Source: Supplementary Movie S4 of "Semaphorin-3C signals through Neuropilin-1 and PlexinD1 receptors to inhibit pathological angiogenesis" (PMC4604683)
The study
The authors test what the secreted guidance protein Sema3C does to endothelial cells, using cultured human umbilical vein endothelial cells (HUVECs), transplanted vessels and mouse retinas.

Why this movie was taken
It is one of a pair (S3 and S4) comparing F-actin in control and Sema3C-treated cells. The file's caption does not name the treatment; from the order of the movies this is most likely the Sema3C-treated one, but that is inferred. How Sema3C was supplied is not stated for this movie; similar experiments used medium conditioned by Sema3C-expressing pericytes. HUVECs carry LifeAct-RFP, a fluorescent peptide that binds F-actin, delivered by adenovirus; it is shown here in greyscale (brighter means more signal). Single panel, wide-field time-lapse, 20× magnification. The printed clock runs from 0 to 119 min over 120 frames, about 1 min per frame. Scale bar 20 µm.

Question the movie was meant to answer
Does the actin cytoskeleton of endothelial cells, or the cells themselves, change over two hours under this treatment, and if so how?

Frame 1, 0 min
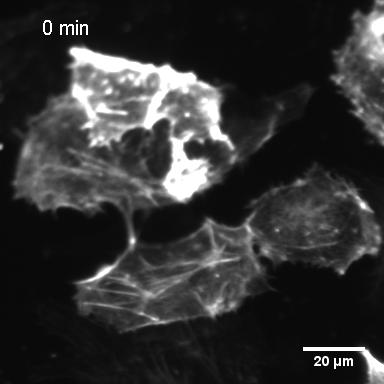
Endothelial cells hold themselves flat by balancing two actin systems. Branched and bundled actin at the edge pushes the membrane outward, while myosin-loaded stress fibres pull against integrin adhesions to the matrix and cadherin contacts with neighbours. In other work, class 3 semaphorins act through neuropilin and plexin receptors; plexins switch off small GTPases of the Ras/Rap family, which weakens integrin adhesion and can collapse the edge. The movie asks whether that balance shifts here, with treatment probably already under way.

At the start, these HUVECs are still spread and anchored. The lower cell, roughly 60 µm long, carries straight LifeAct-labelled stress fibres and concave, actin-lined margins between pointed corners, the shape expected of a cell under tension between adhesion sites. It touches its rounder neighbour, which has fewer long cables and a fringe of short spikes, and a thin actin-containing strand links it to the upper group. In that group, a very bright cell seems to overlap dimmer, spread ones. Its thick bands and dark gaps could mean dense contractile actin and thinning cytoplasm, but adenoviral expression varies between cells, so brightness alone cannot show more F-actin. One frame cannot tell whether the spikes are protruding or left by retraction.

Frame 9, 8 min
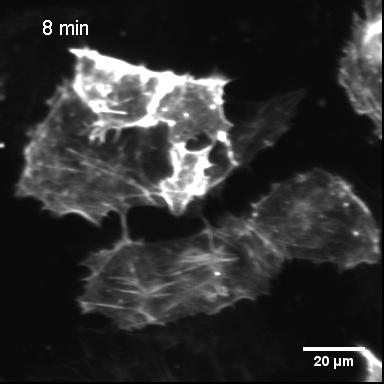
The cells are remodelling their edges within minutes, but in both directions, so this is not yet a collapse. In the lower cell, the heavy actin cable along the concave left margin thins away within about 3 min, and cytoplasm fills the bay behind it with a short-toothed edge. Local release of tension probably let branched actin push outward there, although a small focus shift early on may exaggerate the fading. At its other end the cell spreads into the gap beside its rounder neighbour, broadening their contact, where fine actin bundles now fan out. Most of its internal stress fibres persist, some rearranged.

In the upper group, the very bright cell's dense lower mass opens into a frame of bundles and sends out a pointed process, while its thin inner sheet draws back to a sharp actin-lined rim. The outer flank of the dim spread cell beside it pulls in by a few micrometres. The strand to the lower cell holds, so adhesion has not failed broadly.

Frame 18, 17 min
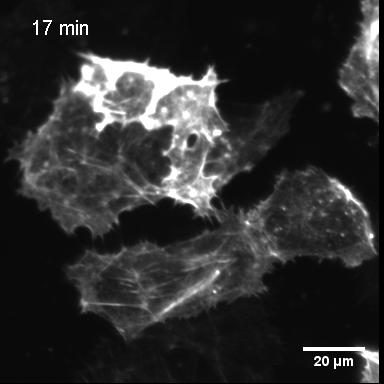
The cells are reorganising tension and still spreading in places, rather than collapsing. In the lower cell, many of the short, crosswise stress fibres thin while one oblique fibre about 25 µm long appears by 10 min and thickens, ending in a bright spot. The pointed corner near its other end reaches out a few micrometres. Myosin is probably merging short bundles into one cable between firm adhesions, which argues against general integrin release in this cell.

The strand to the upper group is lost between about 11 and 14 min (focus drifts then, hiding the moment it parts). The dim cell's edge advances into that gap by several micrometres, so its retraction did not snap the strand.

The very bright cell closes its inner gap to less than half its former width, and its bundled lower frame becomes a more continuous sheet with a broad, spiky front, probably through renewed branched actin growth. The earlier opening was therefore at least partly reversible.

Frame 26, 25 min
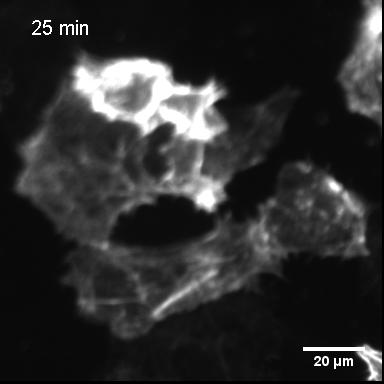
The balance now tips toward contraction, most clearly in the very bright cell. From about 20 min its spread inner sheet gathers into thick actin bands beneath the cell body, leaving a thin, dim bridge to a narrower lower front. Its taut outer margin slackens and draws in around the rounded central region. Actomyosin is probably pulling in cytoplasm as adhesions yield, so the spreading seen at 17 min was short-lived. Focus softens from 20 min, so the knob-like look of the lower front and the loss of its spikes cannot be trusted, although the bands, the thinned sheet and the moved margin are too large to be blur.

The rounder neighbour pulls in its free outer flank by roughly 3 µm yet keeps its contact with the lower cell. That cell holds its oblique stress fibre, while one pointed corner becomes a blunt lobe, probably after local release of tension.

Retraction is not universal: the dim cell extends a lower corner that meets the lower cell by about 22–25 min. Whether cadherin junctions form there cannot be seen.

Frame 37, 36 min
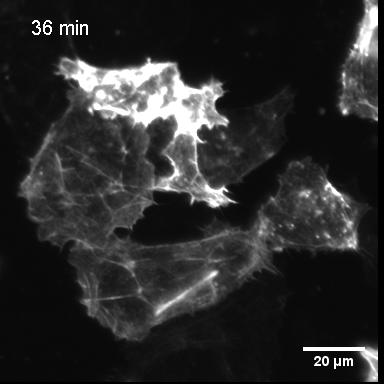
The contraction at 25 min is not general. With focus back by 28–29 min, the very bright cell's lower front proves to be a flat, spiky foot, not a collapsed one. From about 30 min the foot and its bridge become taut, with concave, actin-lined rims between pointed tips, as expected when actomyosin pulls between holding adhesions. The cell body stays compact and mottled with dense actin, its domed outer margin straightening while one corner pushes out.

The dim cell is the clearest spreader. It sends a toothed lobe several micrometres into the gap toward the lower cell, leaving only a small hole beside their contact, and fills out its outer lower flank, probably by branched actin growth.

The lower cell keeps its oblique stress fibre and draws in one side corner by about 5 µm, with bundles lying along that edge. The rounder neighbour pulls in its free lower corner slightly but stays attached. Its interior also gains actin puncta, from about 18 at 17 min to 26–36 between 28 and 36 min, all in sharp frames; these could be podosomes, endocytic patches or broken fibres. Adhesion is being lost locally, not cell-wide.

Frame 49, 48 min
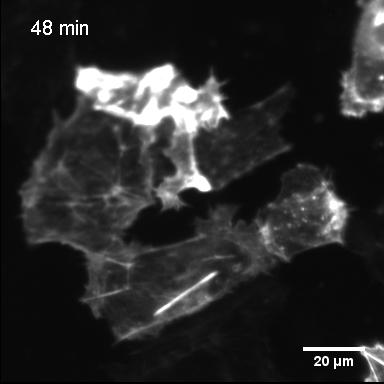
Contraction now gains ground on the cells' outer margins, while protrusion persists toward the gap between them. The very bright cell's far corner stays pointed to about 40 min but is already drawing in from about 38 min; by 48 min it has retreated 5–6 µm and become a blunt mass. Its foot splits its behaviour: one pointed tip rounds into a dense knob by 44 min, while the other side pushes out a spiky lobe by 46 min. Softer focus on this cell coarsens its actin, so whether its body bands truly thicken cannot be judged, but the edge movements are real.

The lower cell draws in its upper outer flank by about 5 µm, and its blunt lower lobe sharpens into a corner with an actin-lined edge, probably as myosin pulls between the remaining adhesions. Its oblique stress fibre holds, and it sends a ruffled lobe into the gap.

The rounder neighbour contracts most: its spread area falls from about 660 to 530 µm² between 36 and 46 min as its outer corners retract by about 3–5 µm and actin concentrates there, but it keeps its contact. This looks like local edge-by-edge retraction, still not collapse; without the control, it cannot be assigned to Sema3C.

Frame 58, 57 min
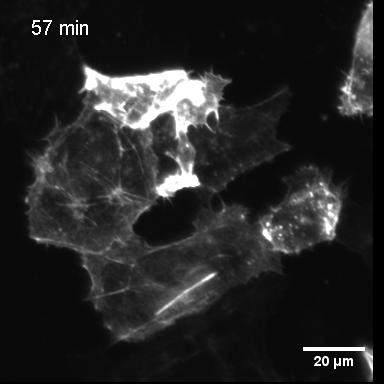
Tension now concentrates along a few taut margins, while neighbouring cells still protrude. The very bright cell's lumpy outer margin pulls into a straight, actin-lined rim by 54–57 min, with its blunt far corner becoming a point again, as expected when actomyosin pulls between adhesions that hold. Its foot loses the spiky lobe between 54 and 56 min and condenses into a dense bar on a narrowed bridge. Focus is sharper now, so this compaction is real. In the body, actin resolves into a meshwork framed by dense bands.

The lower cell extends thin actin-containing processes across the gap by 54 min; they reach the dim spread cell beyond the foot. Its contact with the other dim cell seals a small hole, and its end beside the rounder neighbour spreads a few micrometres. Its oblique stress fibre persists, shortened little if at all, and by 54 min fine bundles fan out across it, so the cable is joined by a new local network. A straight cable still runs into its pointed lower corner, while the edge beside it becomes toothed, probably where branched actin growth replaces tension. This remains redistribution, not collapse.

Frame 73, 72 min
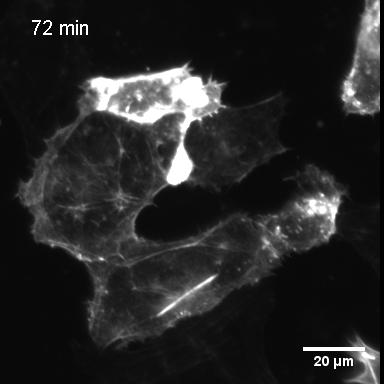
The very bright cell is now withdrawing its foot, so here contraction is beating adhesion. Its bridge thins to a taut thread by about 64 min, and between 64 and 67 min the remaining flat sheet collapses into the foot, which becomes a dense teardrop roughly half its former width and a few micrometres nearer the body. Myosin is probably gathering actin and cytoplasm as peripheral adhesions let go, much as in tail retraction. The body's far corner blunts again too.

The lower cell's link to the dim cell beyond the foot did not last: its thin loop is gone by 67 min, the lobe withdraws, and a smooth actin-lined arc borders the reopened gap, suggesting restored tension. Yet its oblique stress fibre stays almost unmoved, its lower outer flank fills out, and its contact with the rounder neighbour broadens as that cell's actin concentrates toward its far side.

The other dim cell replaces marginal spikes with a broad rim inside which curved actin bundles lie, consistent with renewed lamellar protrusion. Collapse is confined to one process.

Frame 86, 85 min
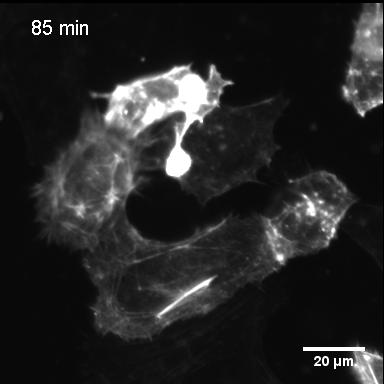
The dim spread cell that had been the best spreader now collapses as a whole, the first cell-wide contraction in this movie. It stays flat and about 45 µm across until 83 min. By 85 min its body is roughly 30 µm across, ringed by spikes that are probably retraction fibres. Its star-like actin nodes draw closer together, so the whole network shortens rather than only the edge. It blurs while its neighbours stay sharp, so it has probably thickened. Such speed suggests peripheral adhesions gave way under existing or surging myosin tension; plexin signalling could do this, but so could light damage.

The very bright cell beside it moves first: its far corner withdraws by about 5 µm, mostly between 79 and 83 min, leaving a thin fibre. Release of that shared border may have helped the dim cell give way, although order alone does not show cause. As the dim cell shrinks, it pulls away from the bright cell's foot, leaving thin strands, but keeps a thin attachment to the lower cell. The foot rounds into a ball.

The dim cell beyond the foot does the opposite, advancing its lower edge a few micrometres into the gap. The lower cell broadens its outer corner and keeps its oblique stress fibre, now slightly bowed, perhaps from lost tension. Collapse is therefore cell-specific.

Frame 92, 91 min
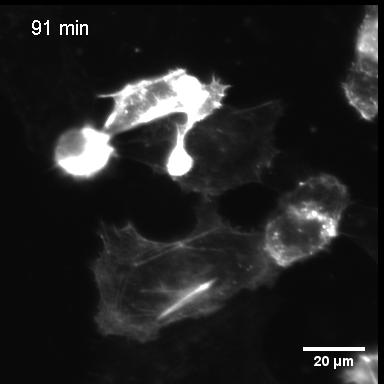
The dim cell's contraction runs to completion, turning a spread cell into a ball about 16 µm across by 90–91 min. Its actin nodes first merge into dense clumps on the side facing the lower cell; the flat margin then pulls in over retraction fibres, and its last strand to that cell is lost between 88 and 89 min. Actomyosin is probably shortening as adhesions fail. The brightening need not mean more F-actin, since the same reporter now occupies a thicker cell. The rounded dark area may be its nucleus or a large bleb; mitotic entry, injury or Sema3C signalling could all cause such rounding.

Its neighbours do not follow. The lower cell keeps a spiky corner where contact broke, holds its oblique stress fibre and rebuilds its bridge to the dim cell beyond the foot by 89–91 min, so it can still protrude. The very bright cell tapers into a taut corner beside the ball. The rounder neighbour blunts its outer point and keeps the central actin band it already had at 85 min, so that band is not a response to the collapse.

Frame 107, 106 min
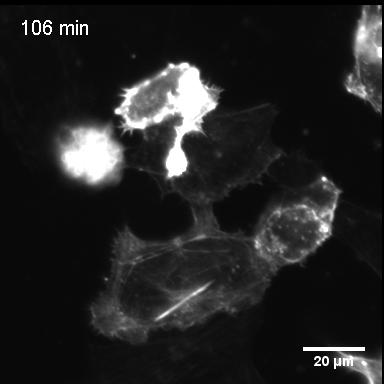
The collapsed dim cell does not re-spread: it stays a ball, and by 104–106 min its outline turns lumpy and blebbed. A contractile cortex is probably squeezing cytoplasm out where membrane attachment is weak, as in dying cells or some mitotic ones; defocus blurs this but does not create the lobes. Its dark area fades from view between 96 and 98 min and reopens on the same side by 105–106 min. That suits a lasting bleb or pocket hidden by glow from a ball too bright to resolve, as well as one that filled and re-formed.

The space it left is being occupied. The dim cell beyond the foot pushes a spiky edge about 5 µm toward the ball between 94 and 106 min, probably because lost contact leaves free matrix for branched actin growth.

The very bright cell contracts around its edge. Its taut corner beside the ball lets go by about 101 min and its far fibre disappears, shortening the body by about 6 µm. The straight rim breaks into dense actin clumps with short spikes, probably retraction fibres, while the foot stays tethered.

The lower cell still resists. It draws in one upper flank by about 5 µm, but arcs of bundles strengthen along its inner margin, its bridge broadens and its oblique stress fibre holds, straight again. The rounder neighbour pulls its outer lobe into a taut point.

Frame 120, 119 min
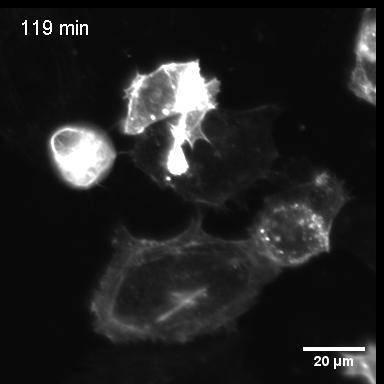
The collapsed dim cell has not recovered, but its surface changes from lumpy to smooth, with one large bulge. A dark pocket with a faint actin rim shows by 108–109 min and protrudes as a bubble with a distinct LifeAct rim by 112 min; the rim then strengthens while the neck below fills out, so by 119 min the bulge merges into a pear-shaped outline. This fits a bleb whose cortex has re-formed. In other cells a re-formed cortex pulls the bleb back [PMC4632591]; here the bulge remains. The ball's opposite end tapers to a thin strand reaching the dim cell beyond the foot, so it is still tethered. Focus has risen toward the ball, sharpening it, so some earlier lumpiness may have been blur. Division is not seen, and death cannot be judged.

The very bright cell partly reverses its contraction: its beaded rim thins, its corner near the ball extends again, and a spiky web spreads beside the bridge, while the foot leaves a small actin bead behind.

The lower cell loses its bridge between about 110 and 115 min, leaving a tapered point, and its outer edge rounds. Its oblique stress fibre dims, looks shorter and is crossed by another bundle; defocus contributes, but tension is probably being redistributed.

Over two hours, many edges retract and contacts are lost, with one complete collapse, while other edges still advance. Attributing this to Sema3C needs the control.

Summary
These HUVECs stay spread by balancing actin-driven edge protrusion and adhesion against actomyosin tension. From 0 to 57 min, edges advance and withdraw locally. The lower cell exchanges most of its stress fibres for one oblique cable (present by 10 min, dominant by 30 min), while the dim cell spreads to meet it. The rounder neighbour loses about a third of its spread area by 57 min (about 830 to 520 µm²) but stays in contact. Contraction then gains ground in the very bright cell: its foot condenses into a teardrop by 67 min and a ball by 85 min, and its body shortens from about 50 to 30 µm over the movie. The dim cell stays flat until 83 min, then rounds by 90 min, breaking most contacts, and does not re-spread; a bleb with an actin rim stands out by 112 min. The dim cell beyond the foot then advances about 5 µm toward it by 106 min. The lower cell remains about 60 µm long, but its cable dims and broad peripheral actin frames it by 119 min. Myosin pulling against weakening adhesions probably explains these retractions, but neither was labelled.

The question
The movie answers partly. Actin organisation and cell shape change over two hours: stress fibres become fewer in the lower cell (0 versus 30 min, both in focus), the rounder neighbour and very bright cell shrink, and one cell collapses (83–90 min, still round at 119 min). The response is uneven, because the lower cell stays spread and some edges advance. The companion movie S3, probably the control, also shows local edge retraction, fading stress fibres in dim cells and a bright pair whose area falls by about a fifth by 40–48 min; no cell there rounds up completely. Local retraction is therefore not peculiar to this movie, and the difference rests on one whole-cell collapse and the lasting contraction of two cells. Semaphorin-induced loss of adhesion could produce these, but so could light damage, viral load, death or mitotic entry. The treatment labels are inferred, few cells are visible, the signal fades and focus varies in both movies, so Sema3C cannot be assigned as the cause from this pair alone.

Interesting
1. The dim cell rounds in about 7 min after more than 80 min spread, suggesting a threshold at which adhesions fail together. The very bright cell's adjoining corner withdraws just before, so loss of support from a neighbour may help. The timing is certain; the mechanism is a guess. Paxillin imaging with a myosin or ROCK inhibitor, plus death and mitosis markers, would separate adhesion failure, contractile surge, death and division.

2. The lower cell keeps one oblique cable, about 22–28 µm long, for over 100 min while most of its other stress fibres thin. It may carry tension between two stable adhesions and help resist collapse. Its persistence is clear; the protective role is speculative. Laser-cutting it and measuring recoil and spreading would test this.

3. The rounder neighbour gains bright actin puncta by about 30 min, before most of its shrinkage, and by about 106 min they lie in a ring about 20 µm across. These could be podosomes, endocytic patches or stress-fibre remnants. The puncta are clear, their identity uncertain, and similar spots occur in S3 cells, so they are not evidence of treatment. Cortactin, vinculin and clathrin markers with a matrix-degradation assay, in control and treated cells, would distinguish them.

